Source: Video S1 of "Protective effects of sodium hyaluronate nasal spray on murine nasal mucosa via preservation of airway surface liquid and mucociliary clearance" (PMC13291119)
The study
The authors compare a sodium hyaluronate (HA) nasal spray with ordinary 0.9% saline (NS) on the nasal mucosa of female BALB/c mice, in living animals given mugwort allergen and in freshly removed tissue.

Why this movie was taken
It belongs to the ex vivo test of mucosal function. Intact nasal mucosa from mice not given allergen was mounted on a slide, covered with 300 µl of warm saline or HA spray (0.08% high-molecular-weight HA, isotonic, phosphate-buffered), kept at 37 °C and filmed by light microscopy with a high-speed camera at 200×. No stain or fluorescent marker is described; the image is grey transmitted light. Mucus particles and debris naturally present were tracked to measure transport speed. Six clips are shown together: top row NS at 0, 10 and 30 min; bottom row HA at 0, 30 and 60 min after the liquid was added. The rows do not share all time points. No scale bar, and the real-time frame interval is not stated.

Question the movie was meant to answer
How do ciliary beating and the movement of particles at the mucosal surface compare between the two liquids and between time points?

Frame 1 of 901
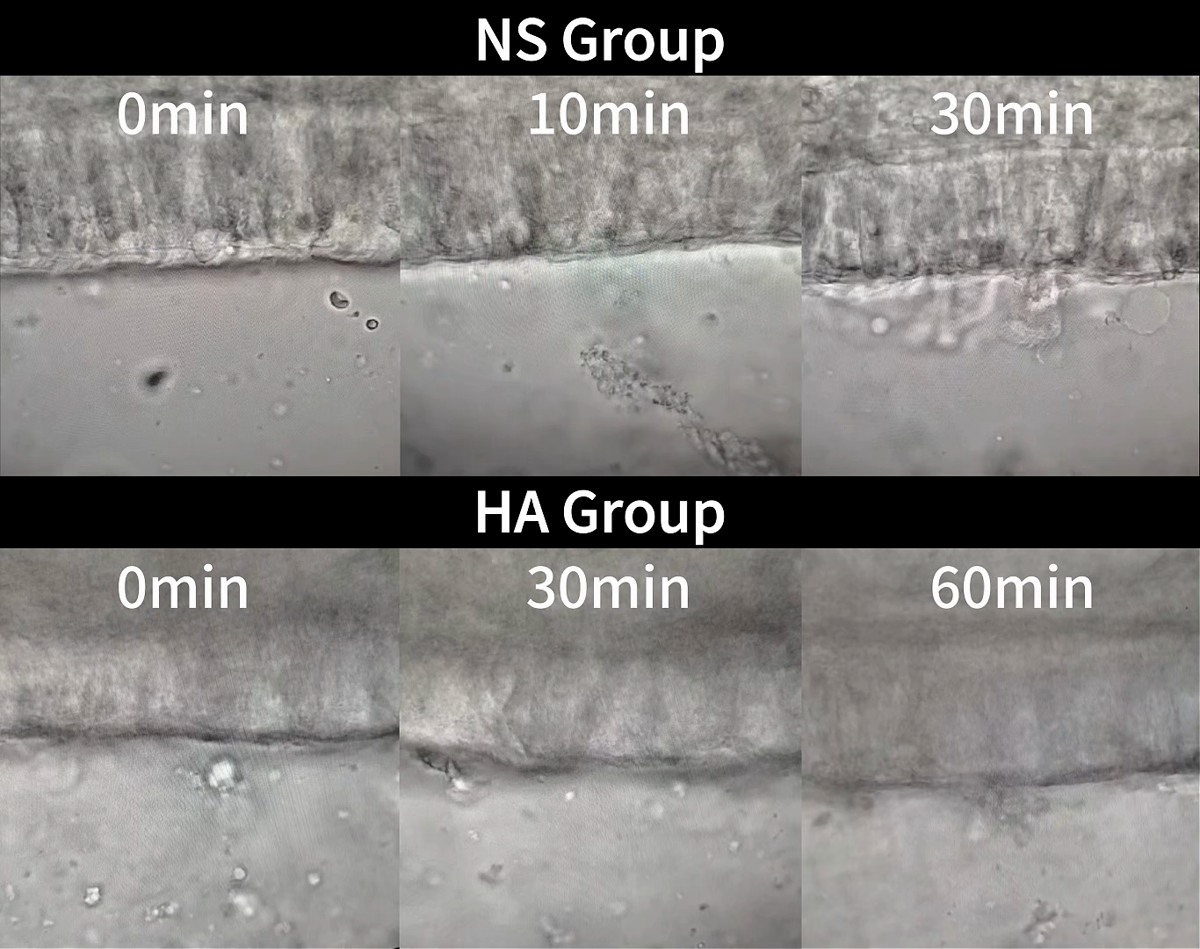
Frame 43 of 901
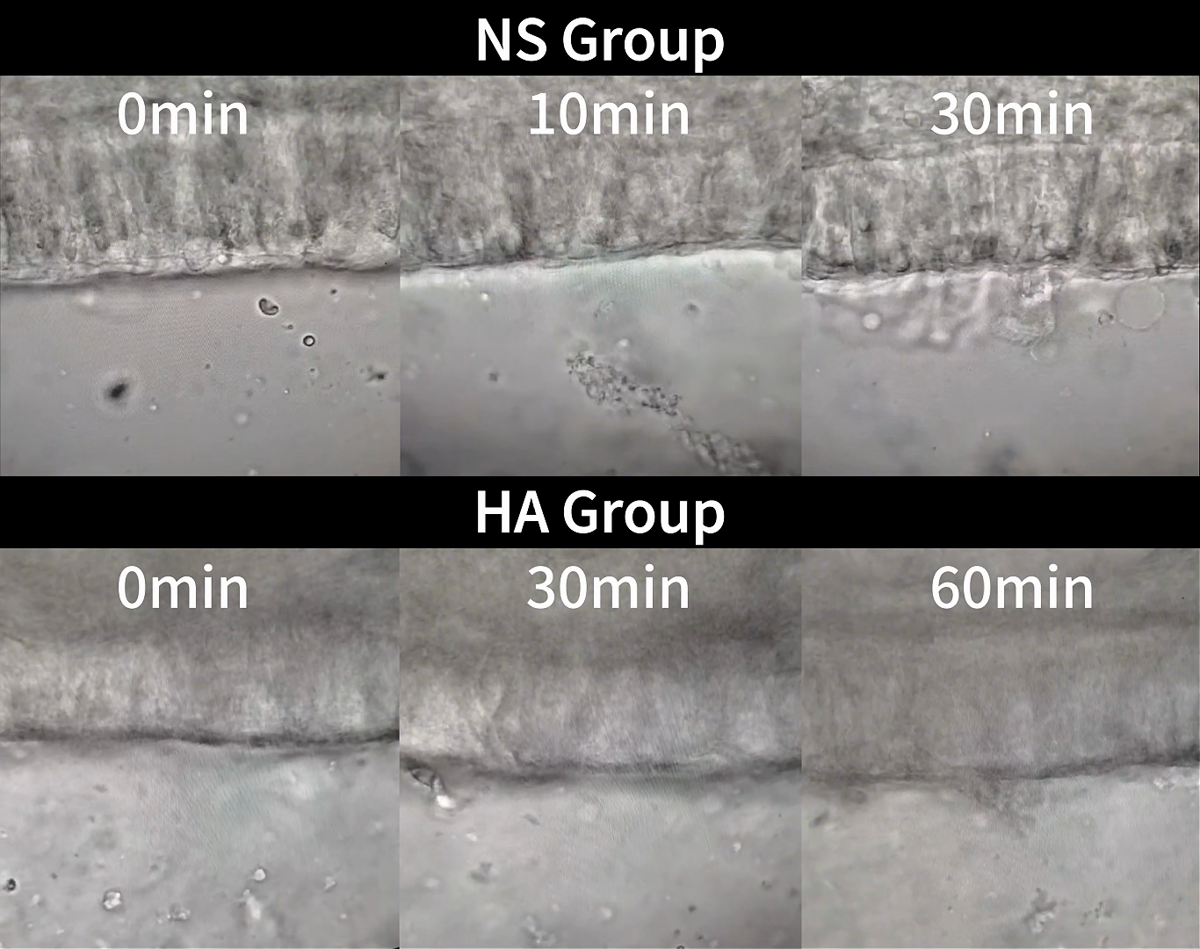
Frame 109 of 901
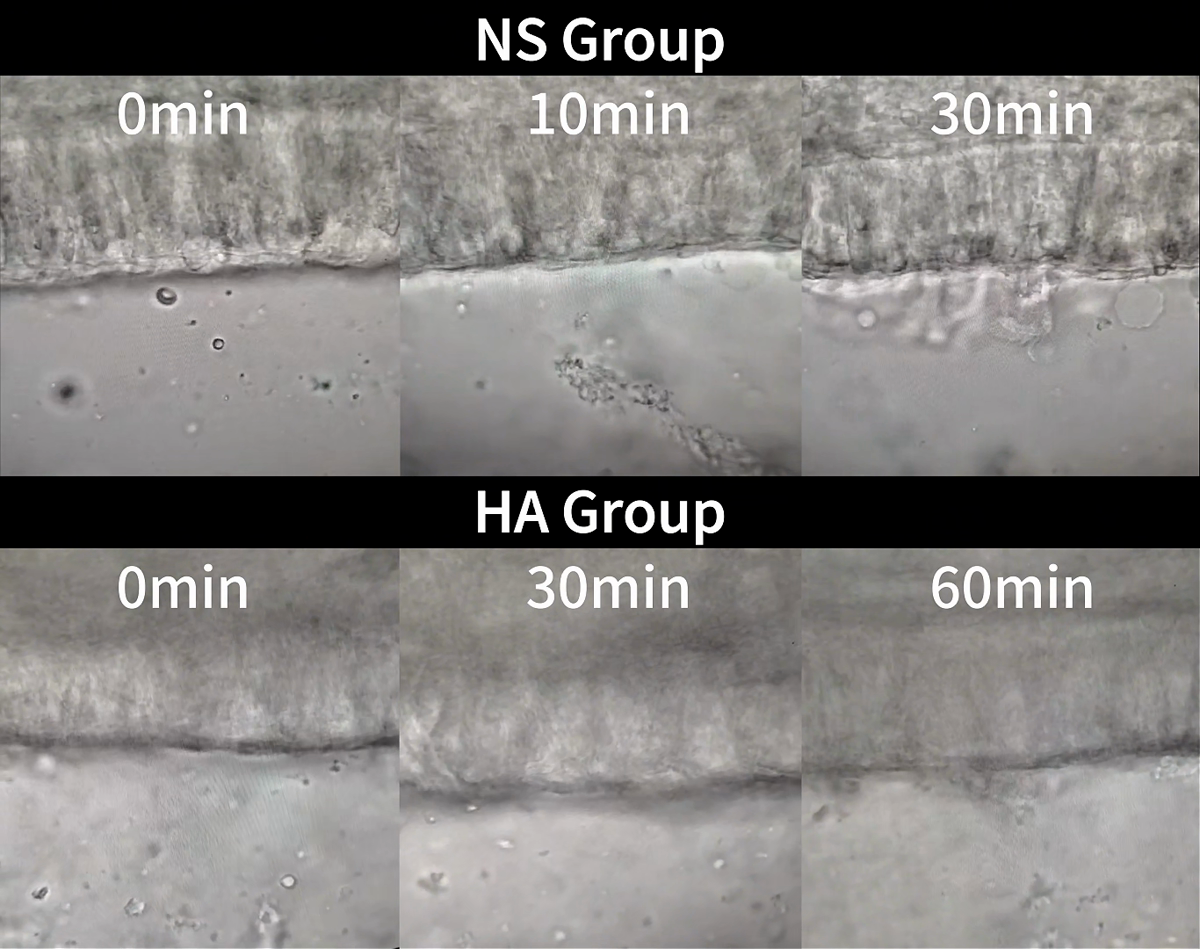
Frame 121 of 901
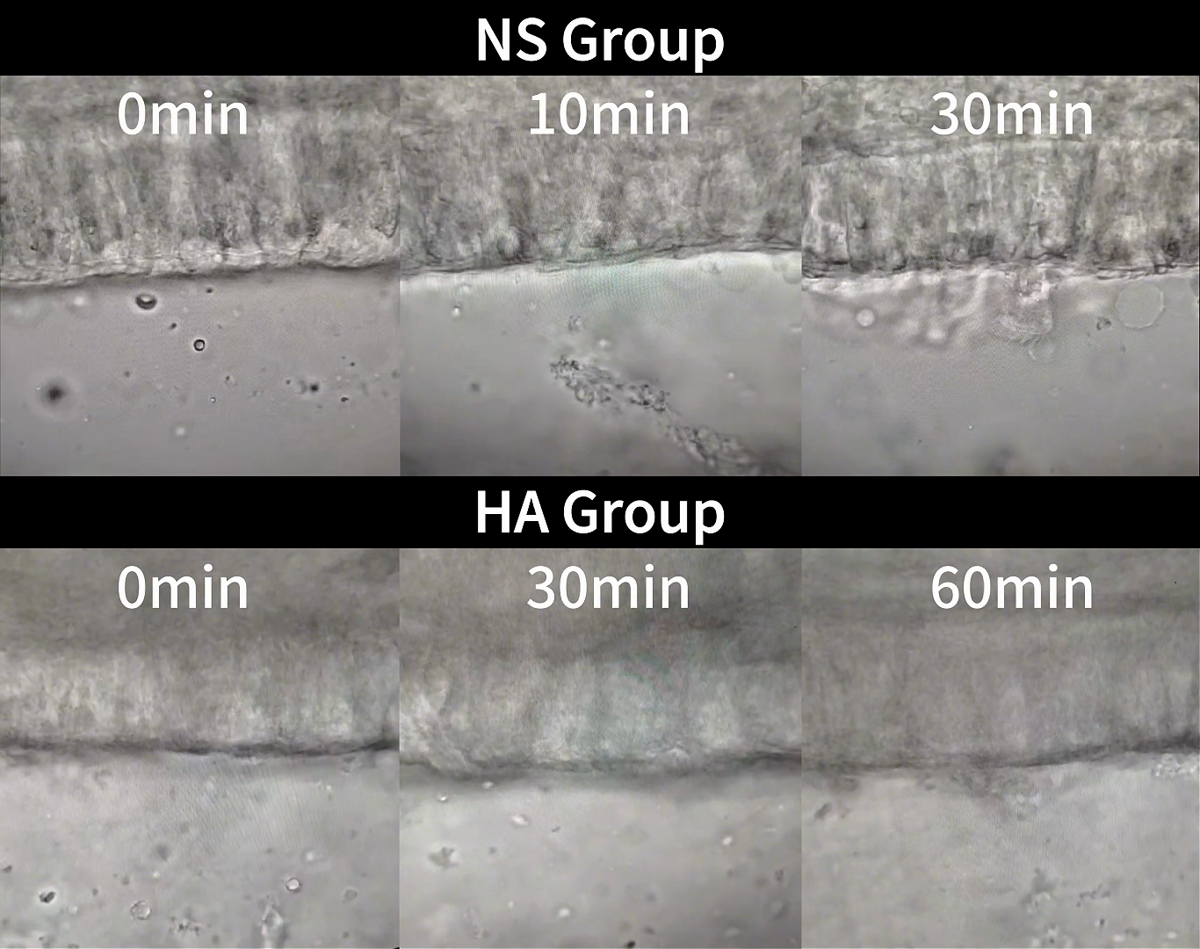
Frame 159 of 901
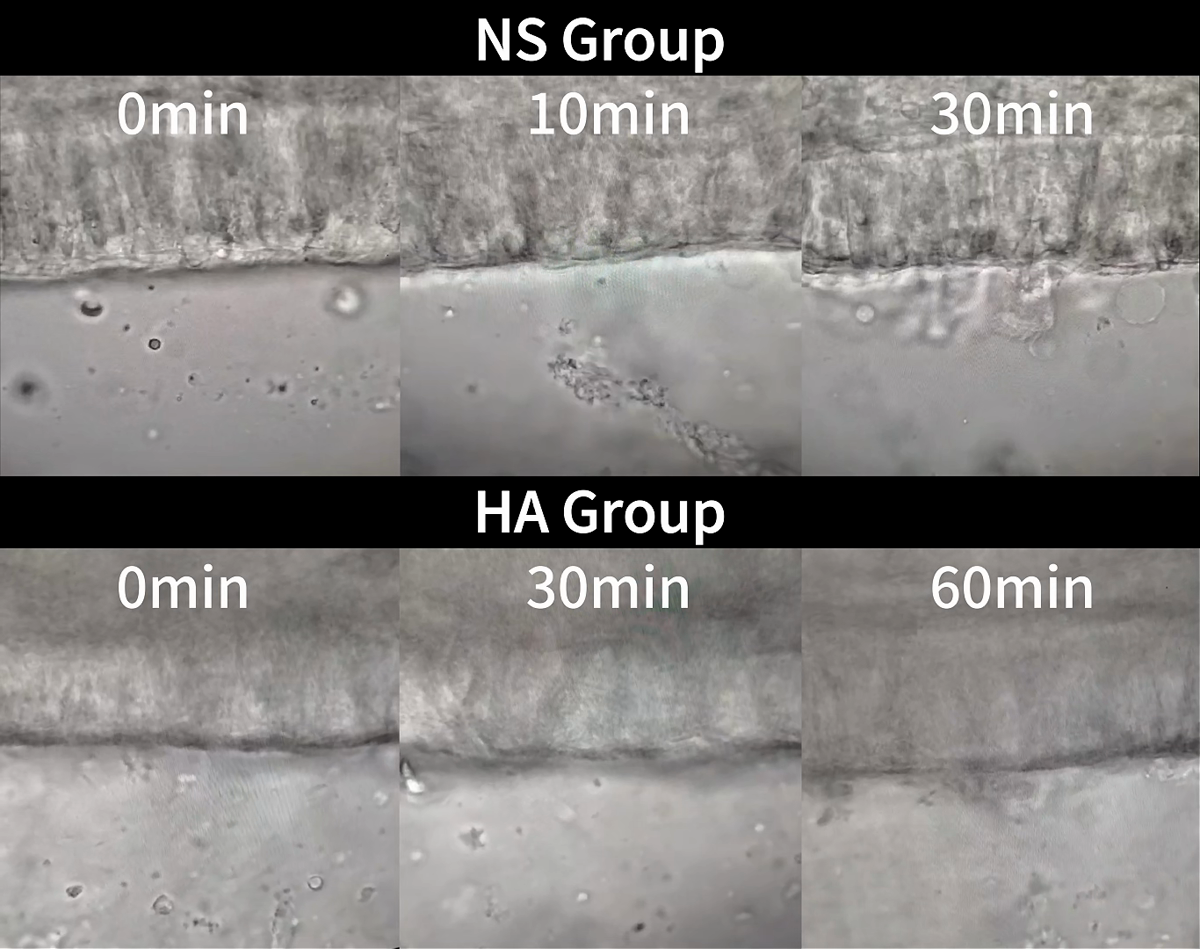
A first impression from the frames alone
Lobed pale bulges stay attached to the saline-treated surface and are not swept away. Seen: clear, smooth lobes hang from a large part of the visible border and keep their place. Comparable lobes are not evident in the fresh saline or 10 min saline clips. Established: stressed epithelial cells can bleb, swell or extrude, and secretory cells can release mucus globules. Inference: saline lacking potassium, calcium and buffer could produce any of these, and the lobes could also load the cilia mechanically. This would be structural damage that neither particle tracking nor beat frequency reports. It is one clip, and a different field or preparation may differ by chance.

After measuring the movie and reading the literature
Rounded bulges cling to beating saline-treated nasal lining
In one of six clips, the 30-minute saline one, a cluster of pale rounded bulges stays put on mouse nasal lining while debris drifts past and the cilia keep beating, but bulges like these are a familiar sign of disturbed airway edges and one clip cannot show that saline caused them.

What cannot be tested comes first. No site is followed through time, nothing is labelled, and each time point is one field, so neither the identity nor the cause of the bulges can be established. What can be tested is whether they exist and stay put, and they do.

In 1 of 6 clips, saline at 30 minutes, blurred pale lobes, a granular globule and a thin-rimmed sphere lie just outside the ciliated border from start to finish. The field drifts some 25-30 pixels and they drift with it. With drift removed, all three tracked parts keep their place to within 4-7 pixels, the sphere least exactly. The same frames show that transport would have been detected: two particles move 42 and 49 pixels, and a third runs quickly along the border past the left lobes. The border beneath and beside the bulges still oscillates. So the idea that they halt the cilia or block local transport finds no support; whether they slow either is untested.

The comparison with other clips is suggestive only. The two earlier saline fields have no such cluster, but one has a round pale profile in its border, and HA at 60 minutes carries an attached tuft of its own. HA clips are softer in focus. I tested this by blurring the saline clip to HA softness: the cluster remained visible, so a cluster this large would probably have been seen, although a lone thin-walled sphere might not. Field and specimen choice remain uncontrolled.

Cell blebs or extruding cells fit the smooth outlines and the clear sphere best. Attached mucus fits the globule; a flap in another plane fits the blurred left lobes. The mucosa was mounted flat, so a side view is presumably a fold or edge, where handling damage is expected (inference).

The paper's four figures show no ex vivo images, and the passages read report transport speed but no bulges; beat frequency was not measured. The nearest known result opened is that blebbing and extruding cells are common in nasal brushings from healthy children. Plain saline is known to impair mouse airway cilia, but the same study found no significant rise in ciliated-cell death after two hours in warm saline, and a review reports unaltered cultured nasal cells in isotonic saline. What remains new is one live view of such bulges over beating cilia.

The deciding experiment follows one site from 0 to 30 minutes in saline, spray buffer and full spray at matched focus, with membrane, mucin and viability labels.

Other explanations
(1) Attached mucus or secreted globules, about 25%. For: granular globule, irregular left lobes; surface attachment of mucus is described in pig airway. Against: the sphere looks membrane-bound; no mucin stain. (2) Tissue fold, torn flap or stuck debris in a neighbouring focal plane, about 20%. For: the left lobes are blurred while the border is sharp, and a side view of a mucosa mounted flat is probably a fold or edge. Against: they move with the tissue. (3) Chance of field or specimen, which cuts across all identities: not excluded; three fields per specimen were filmed and one is shown per time. (4) Absence in HA is only a focus effect: HA tissue is softer (LoG SD 0.36-0.68 against 2.07-2.41), but simulated blur leaves the cluster visible, so this is weakened for the cluster; a single thin-rimmed sphere could still be missed, and digital blur is not true defocus. (5) Codec or moire artefact: rejected for the outlines, though moire texture lies over the globule. (6) The lobes load or slow the cilia: untested; cilia beat beneath and beside them and one particle passes the left lobes quickly, so they do not stop transport locally.

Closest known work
Nearest: PMC7545929 (opened, passages): nasal brushings of healthy children by electron microscopy; under 18 years, on average 31.5% of cells extruded from the epithelial edge and 21.1% had cytoplasmic blebbing. Same: blebs and projecting cells on nasal ciliated edges of healthy donors. Differs: human, fixed, brushed, no saline time course. PMC13564408 (opened, Results and part of Discussion): 0.9% saline impairs mouse tracheal cilia and flow and later ciliated-cell viability. Same: mouse airway, saline, 37 °C, ex vivo. Differs: trachea, slower, no blebs in the passages read. PMC8620232 (opened, passages): attached mucus in pig airway, a rival identity. PMC3602288 (opened, passages): mouse airway damaged by pneumococci loses columnar shape and clearance while cilia beat; different insult. PMC7998085 (opened, passages): review, isotonic saline leaves cultured nasal cell morphology unaltered, against the saline reading. Left as new: live side view of such bulges holding fast over beating cilia on a mouse nasal explant, in one clip.

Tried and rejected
A registration script failed on an argument name and was rewritten. A fixed template for the bright dot failed once it left the clip; it was retracked in stabilised frames and stopped at frame 517. The fraction-of-columns measure gave 0.92 in both NS 30 and HA 60 and 0.71-0.78 in NS 0 and HA 0, so it does not single out the lobes and was rejected as a lobe count. My first view that poor HA focus might explain the absence was tested by blurring and largely failed for the cluster. The sphere rim fluctuates 5.5 times more than tissue at 0.02-0.06 cycles/frame, the globule 2.3, the left lobes 1.0; not used as evidence of pushing by cilia, because imperfect stabilisation of a sharp edge gives the same. Absolute speed and Hz not computed: no scale bar or frame interval. The HA 60 border band includes tissue and is not used to claim arrest.

